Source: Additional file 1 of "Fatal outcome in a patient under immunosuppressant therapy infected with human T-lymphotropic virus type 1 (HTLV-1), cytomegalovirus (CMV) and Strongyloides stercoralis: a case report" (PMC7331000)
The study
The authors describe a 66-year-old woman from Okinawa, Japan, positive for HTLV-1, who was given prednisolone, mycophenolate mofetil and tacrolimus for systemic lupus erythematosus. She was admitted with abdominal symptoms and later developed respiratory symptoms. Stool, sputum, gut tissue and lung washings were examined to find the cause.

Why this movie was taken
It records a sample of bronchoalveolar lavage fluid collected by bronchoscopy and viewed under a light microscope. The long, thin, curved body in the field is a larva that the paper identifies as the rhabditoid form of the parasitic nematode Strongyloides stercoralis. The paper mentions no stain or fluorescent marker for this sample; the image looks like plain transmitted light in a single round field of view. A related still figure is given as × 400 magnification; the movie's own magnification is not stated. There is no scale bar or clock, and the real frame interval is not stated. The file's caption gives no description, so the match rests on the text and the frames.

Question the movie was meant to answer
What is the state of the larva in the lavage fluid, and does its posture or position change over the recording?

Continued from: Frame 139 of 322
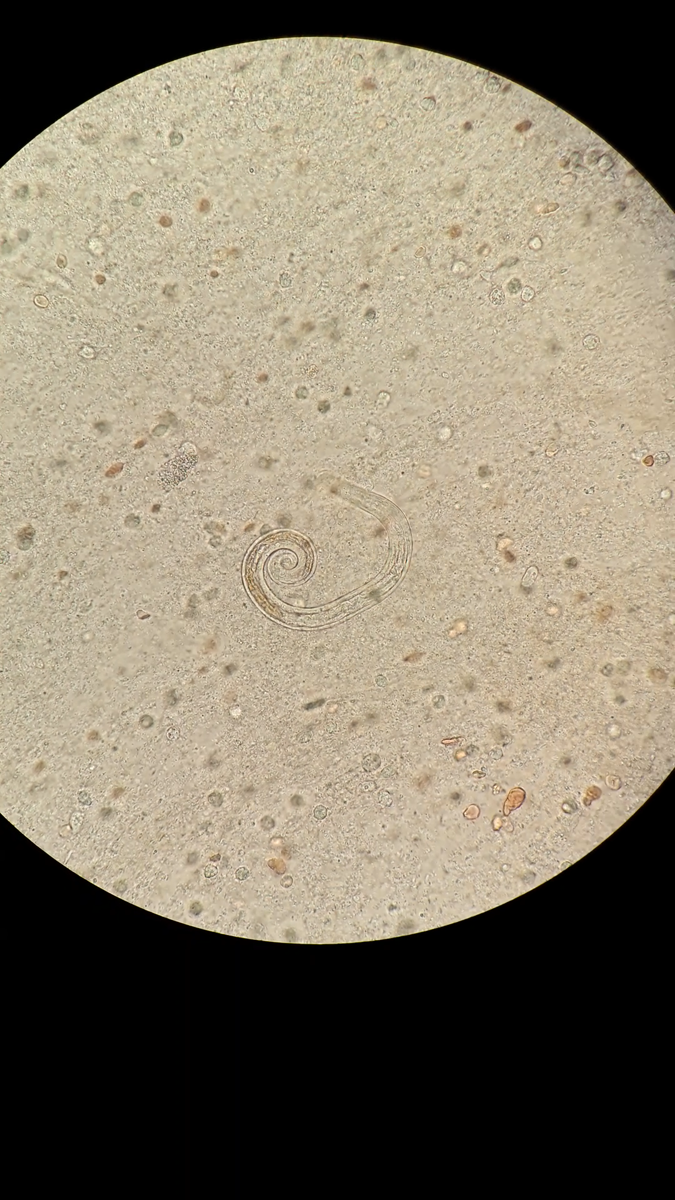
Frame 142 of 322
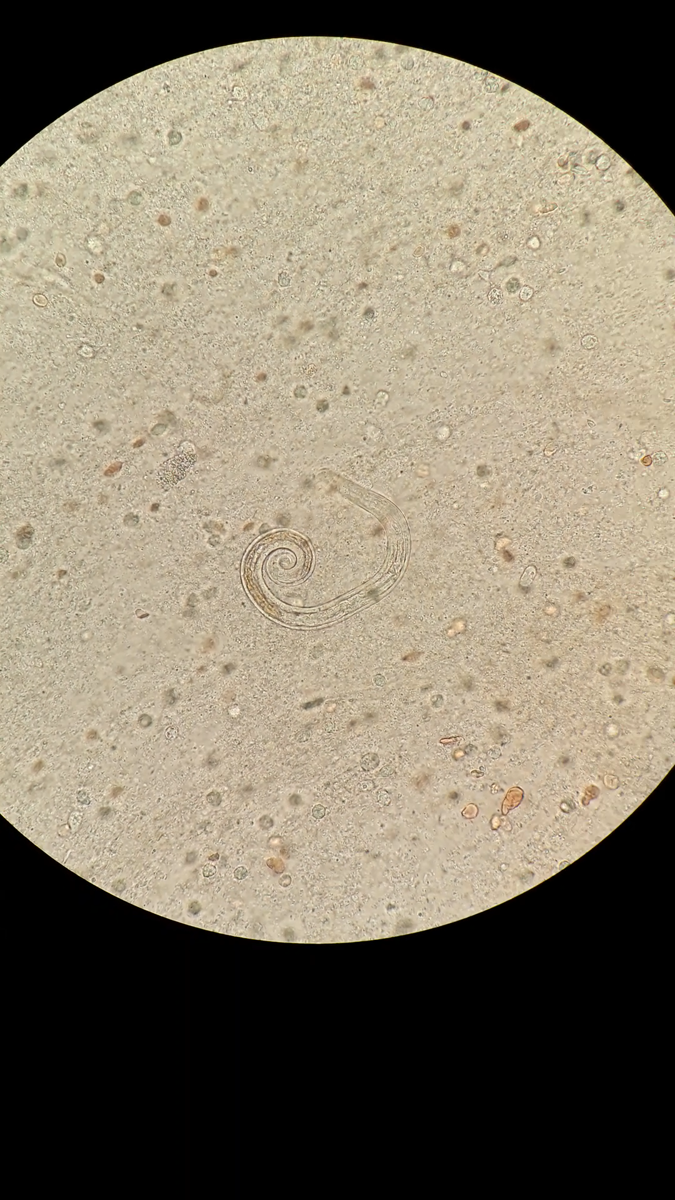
The larva is still slowly opening its front half over these three frame steps, continuing the outward easing that began shortly before. The blunt, probably anterior part moves outward by about a tenth of a body width relative to the still host cells, while the loosened tail-like spiral and the broad mid-body arch hold their curvature. A gradual loss of inner-side muscle tone near the tip, perhaps helped by cuticle recoil, would fit this pace; it is not a new head swing.

No bending wave starts and the larva does not crawl. The change is confined to the front, so the rear neither unwinds further nor tightens again. The host cells, including the edge cluster and the group of three beyond the blunt end, keep their spacing; the brighter edge reflects illumination, not cell recruitment.

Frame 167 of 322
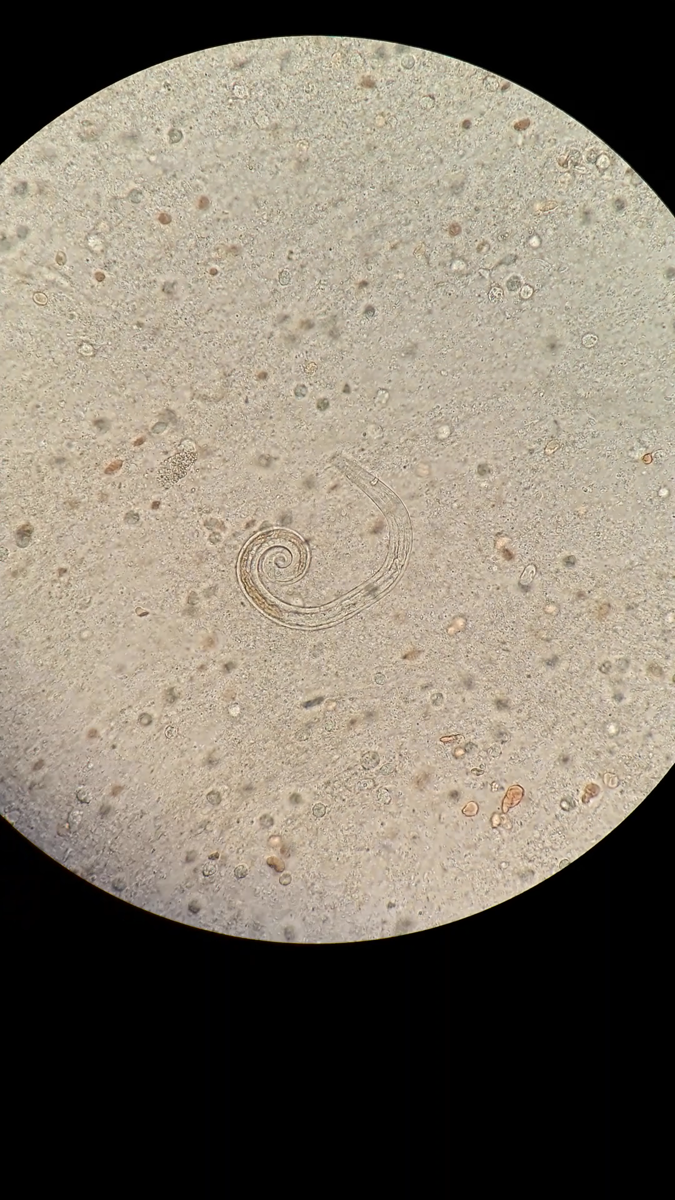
The larva is slowly uncurling its front half, continuing the slight outward easing that was too small to count in the previous note. The blunt, probably anterior tip moves gradually away from the coil, and the bend just behind it opens into a shallower arch, while the neighbouring host cells barely move. The inner-side muscle there is probably relaxing, with cuticle recoil or mild outer-side shortening straightening the body; the slow pace suits graded relaxation better than a vigorous stroke.

The tail-like spiral stays wound and shifts slightly away from the front, probably pushed by the opening arch. Its turns show no clear further unwinding, so the rear largely keeps its curl while the front adjusts. No wave travels along the body, and this remains a change of posture rather than crawling. The small dark body near the front keeps its place as the larva moves, again suggesting it is not attached. The returning edge shadow is only illumination.

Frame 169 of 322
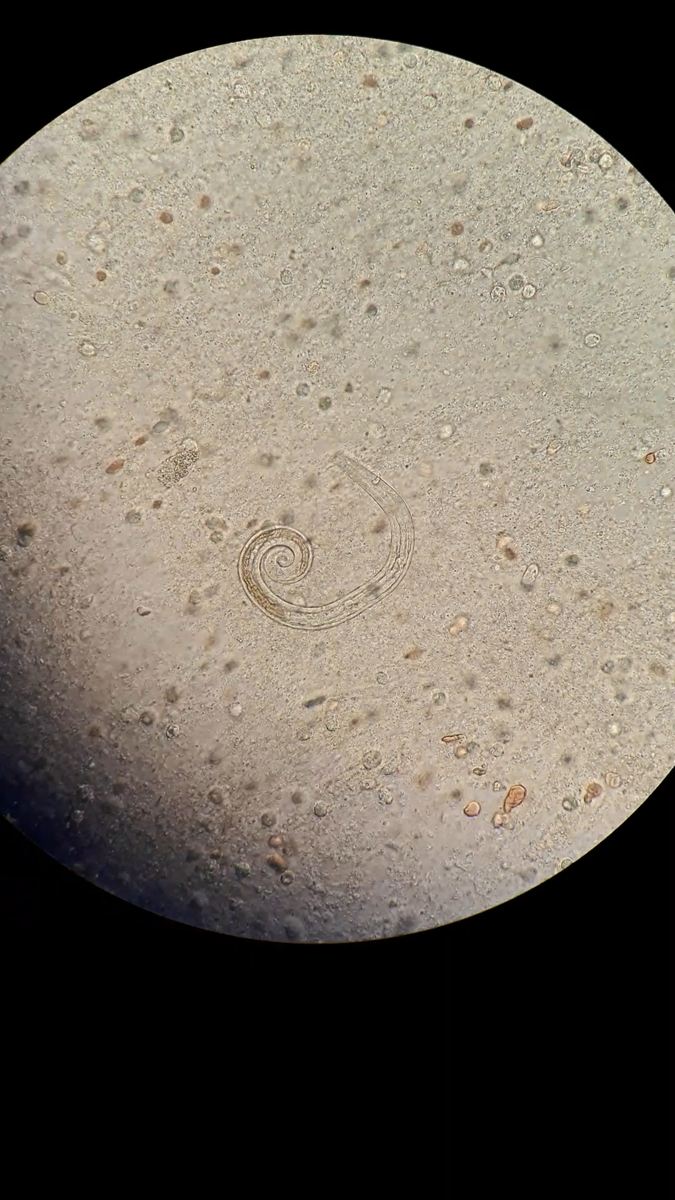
The larva shows no measurable change of posture over these two frame steps. Its blunt, probably anterior end, the opened arch behind it and the tail-like spiral keep their curvature, and the worm's tiny displacement is shared by the neighbouring host cells. The slow uncurling of the front half has therefore either paused or is continuing too gradually to register over so short a stretch. If the inner-side muscle is still relaxing, it is doing so slowly, and no new contraction, bending wave or crawling begins. Given the earlier head swings, this stillness says nothing against the larva being alive.

Host cells on the coil's side of the field look darker and more sharply edged only because the shadow has deepened and light reaches them more obliquely. They keep their spacing, so they have neither gathered toward the larva nor visibly changed state.

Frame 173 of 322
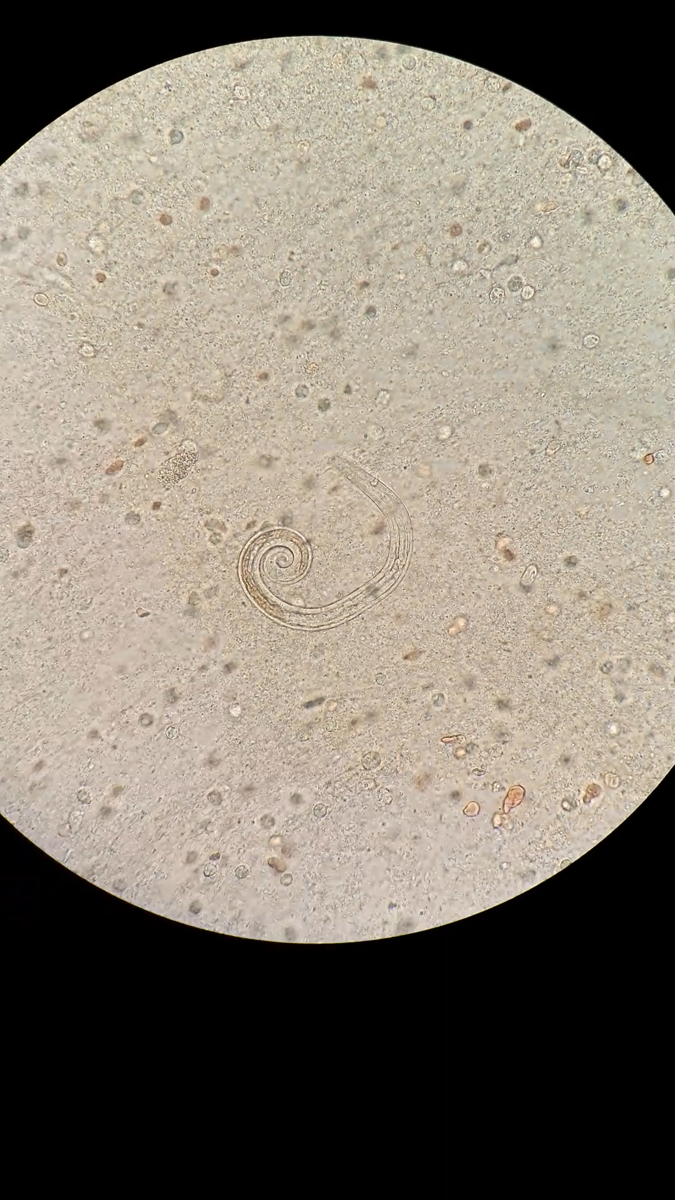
The larva is still in its pause. Over these four frame steps its tail-like spiral, mid-body arch and blunt, probably anterior end keep their curvature, and any displacement of the tip is no larger than the slight drift shared by the neighbouring host cells. Its body-wall muscles are therefore holding a steady balance or resting, with no new head swing, measurable uncurling or bending wave. The intestinal granules in the coiled half also keep their pattern, so no gut movement is detectable. Because the larva has already moved by itself, this short stillness fits its habit of adjusting and then holding, and does not suggest it is failing.

The host cells on the coil's side stay in place while the shadow lifts from them. They turn paler and softer-edged without moving, which supports the earlier reading that their dark, sharp look came from oblique light and not from a change in the cells.

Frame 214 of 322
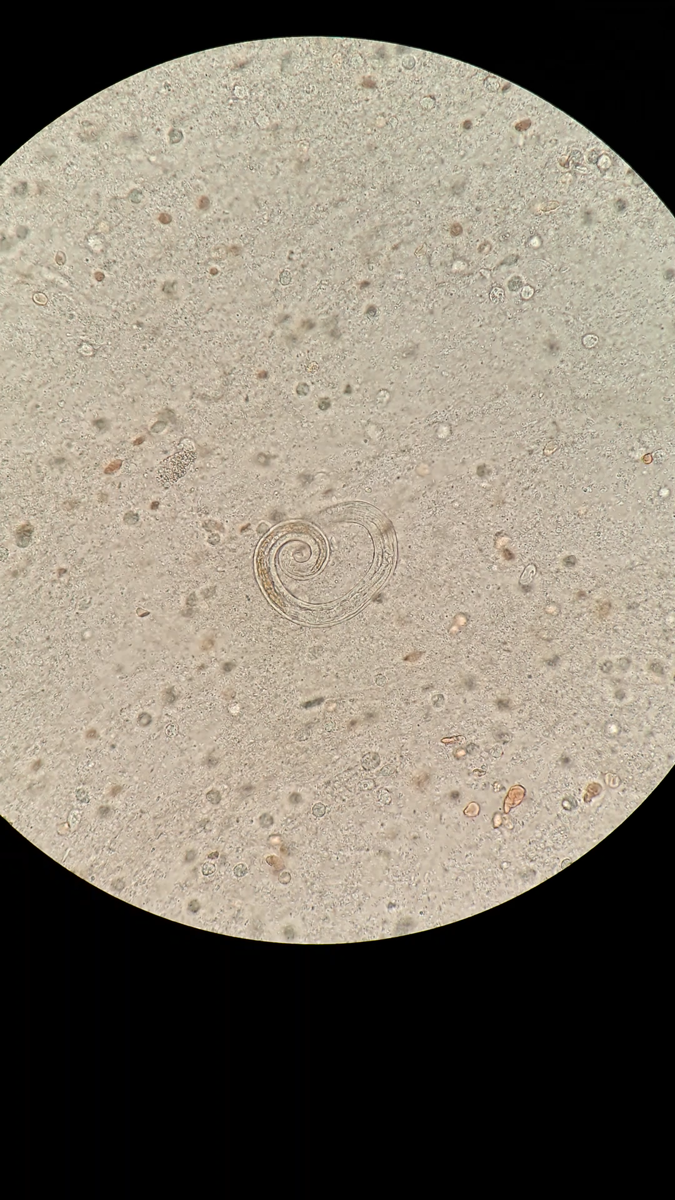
The larva ends its pause with a second inward sweep of its front end, curling its whole body into an almost closed ring. It changes little at first, then from about frame 183 the blunt, probably anterior end swings back toward the coil within some eight frames and tightens a little further. It holds there briefly and, over the last ten frames or so, just begins to ease. Inner-side muscle along the front half is probably shortening while the outer side relaxes, and the hold suggests sustained tone on that inner side. The tip now fades where it meets the outer turn of the coil, so it probably lies against or at a different depth from it.

The tail-like spiral stays wound and is drawn almost a full body width toward the front half, mostly as a mechanical reaction, while neighbouring host cells keep their places. A dark body that overlay the mid-body now sits at its outer edge because the larva slid past it, so it was not attached. The bending again favours one side and gives no clear crawling.

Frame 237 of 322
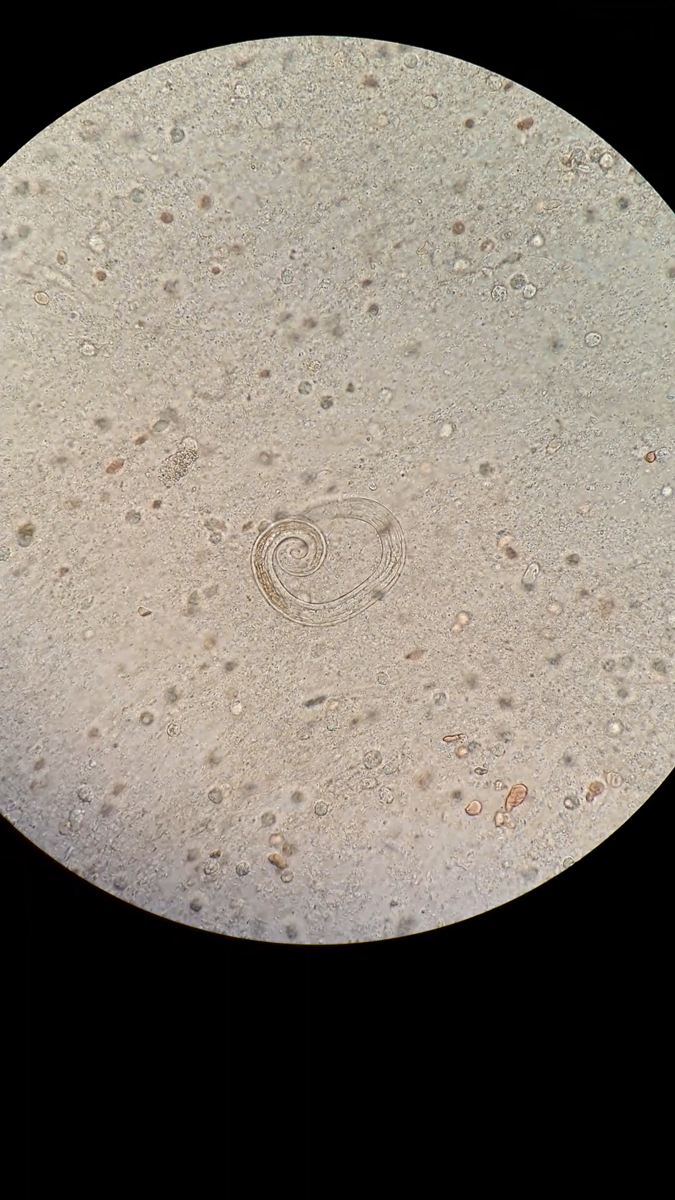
The larva is slowly easing its closed ring, so the strong inward curl is relaxing without a new head swing. The easing runs through the whole interval: the arch beside the coil bulges outward from the start, fastest in the first half, and the part nearer the blunt end follows gradually, so the space between arch and coil widens. The inner-side muscle is probably losing some tone, with cuticle recoil and internal pressure opening the bend. The blunt, probably anterior tip still fades beside the outer turn of the coil, so the front has not uncurled.

The tail-like spiral stays wound but shifts about a fifth of a body width away from the arch relative to neighbouring host cells, probably pushed as the ring widens. The dark body that sat at the outer edge of the mid-body is now partly overlain again, because the larva slid back past it. This repeats the pattern of a quick flexion followed by slow easing, again without a travelling wave or crawling. The host cells keep their spacing.

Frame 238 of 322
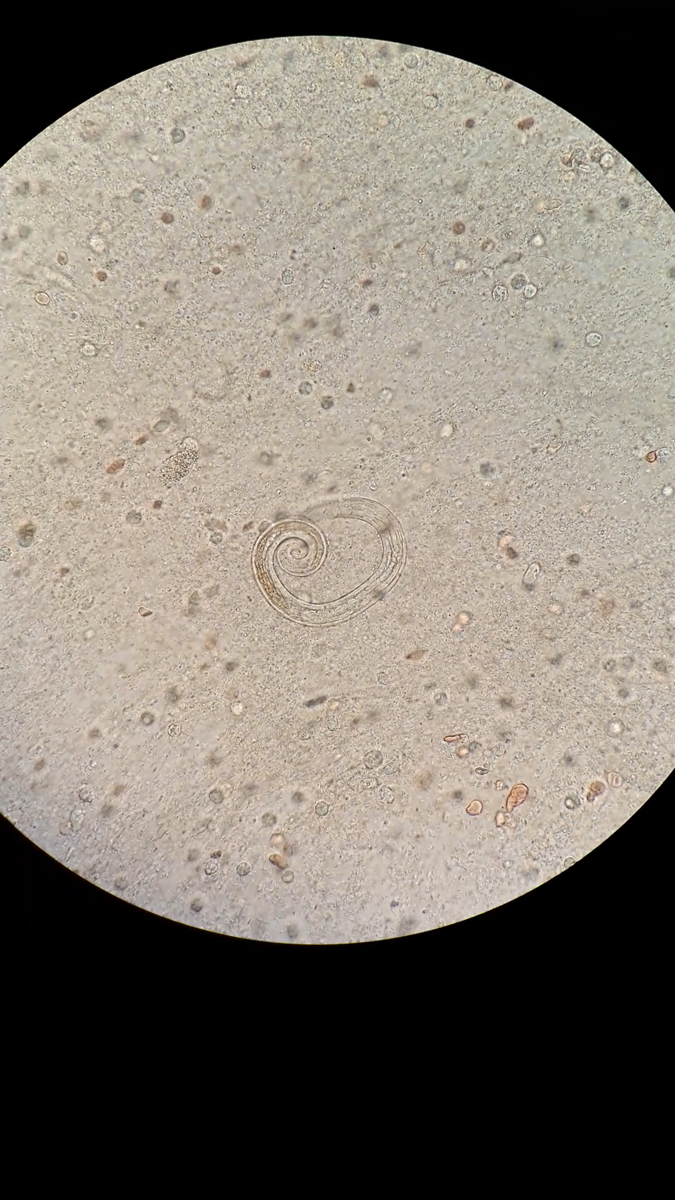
The larva holds its partly eased ring across this single frame step. Its tail-like spiral, mid-body arch and blunt, probably anterior tip, still faded beside the outer turn of the coil, keep their curvature. The outer edge of the arch may lie very slightly further out, which would fit the slow loss of inner-side muscle tone continuing, but the difference is no larger than the small drift shared by the neighbouring host cells and should not be counted as movement. The dark body still overlies the mid-body, so the larva has not slid measurably beneath it, and the intestinal granules in the coiled half keep their pattern.

The host cells on the coil's side keep their spacing and outlines while the shadow lifts from them, so the lavage fluid is still and the cells show no response to the larva. One step is too brief to tell whether the easing has paused or continues slowly.

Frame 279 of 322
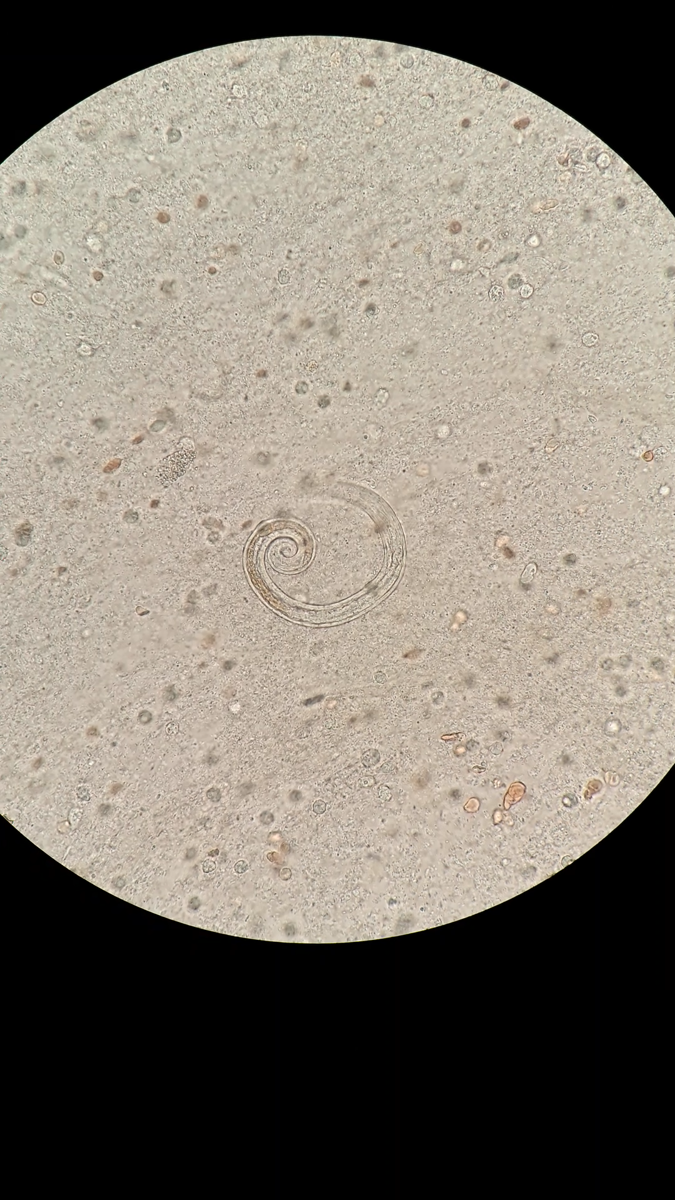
The larva is uncurling the front half of its ring, continuing the slow recovery from its last strong inward flexion. The front arch lifts outward from the start of the interval, a clear gap opens between the blunt, probably anterior end and the coil before the middle, and the movement slows again toward the end. The inner-side muscle is probably losing tone gradually while cuticle recoil and internal pressure straighten the front; mild outer-side shortening could contribute, but there is no quick stroke that would require it.

The tail-like spiral stays tightly wound and shifts about a third of a body width away from the front relative to the host cells, probably pushed by the opening arch. This again shows the front relaxing while the rear keeps its curl. The blunt end still fades although it is now clear of the coil, so it probably tilts out of the focal plane. No travelling wave or crawling appears, and the surrounding cells keep their spacing.

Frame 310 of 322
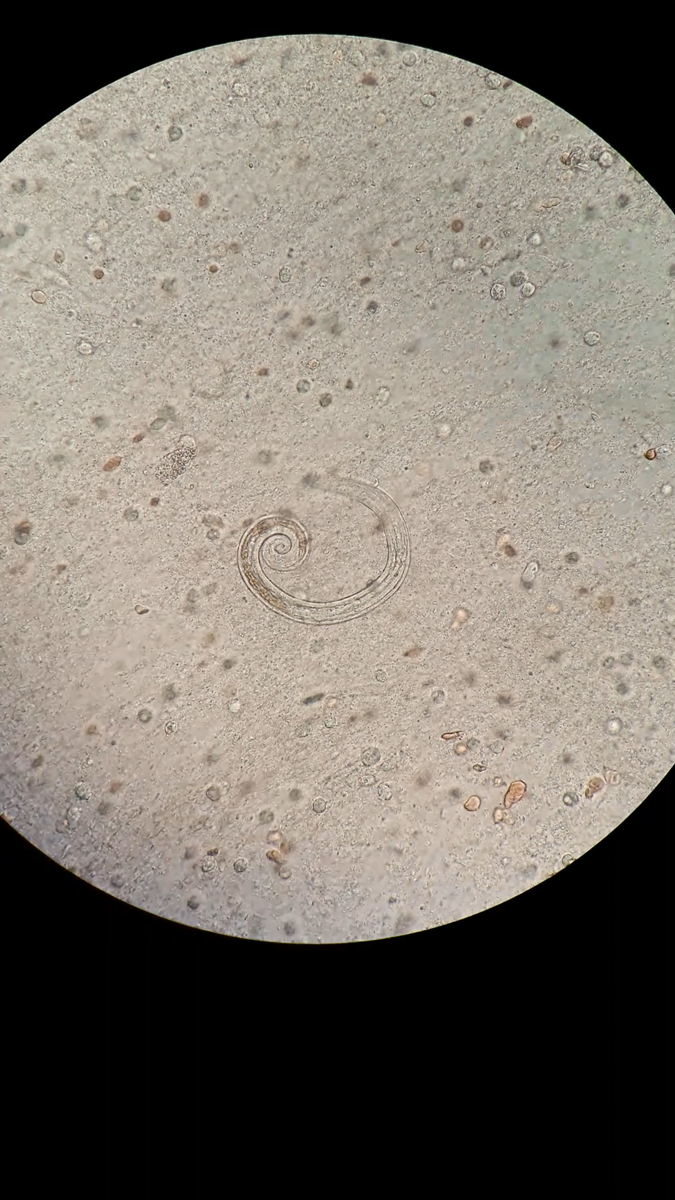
The larva keeps uncurling slowly, so the front half is still recovering from its last inward flexion. Its ring widens gradually through the interval: the front arch moves outward while the tail-like spiral shifts the opposite way, and the host cells around them stay almost still. This fits a graded loss of inner-side muscle tone, with cuticle recoil and internal pressure opening the bend. The spiral itself stays wound, so it is probably being pushed aside rather than unwinding.

A dark body that overlay the front arch now lies nearer its inner edge because the larva slid outward past it, again suggesting that it is not attached. The blunt, probably anterior end still fades, so its own movement cannot be followed well.

The larva remains alive late in the recording, repeating its cycle of flexion and slow easing without a travelling wave or clear crawling. The returning edge shadow is only illumination.

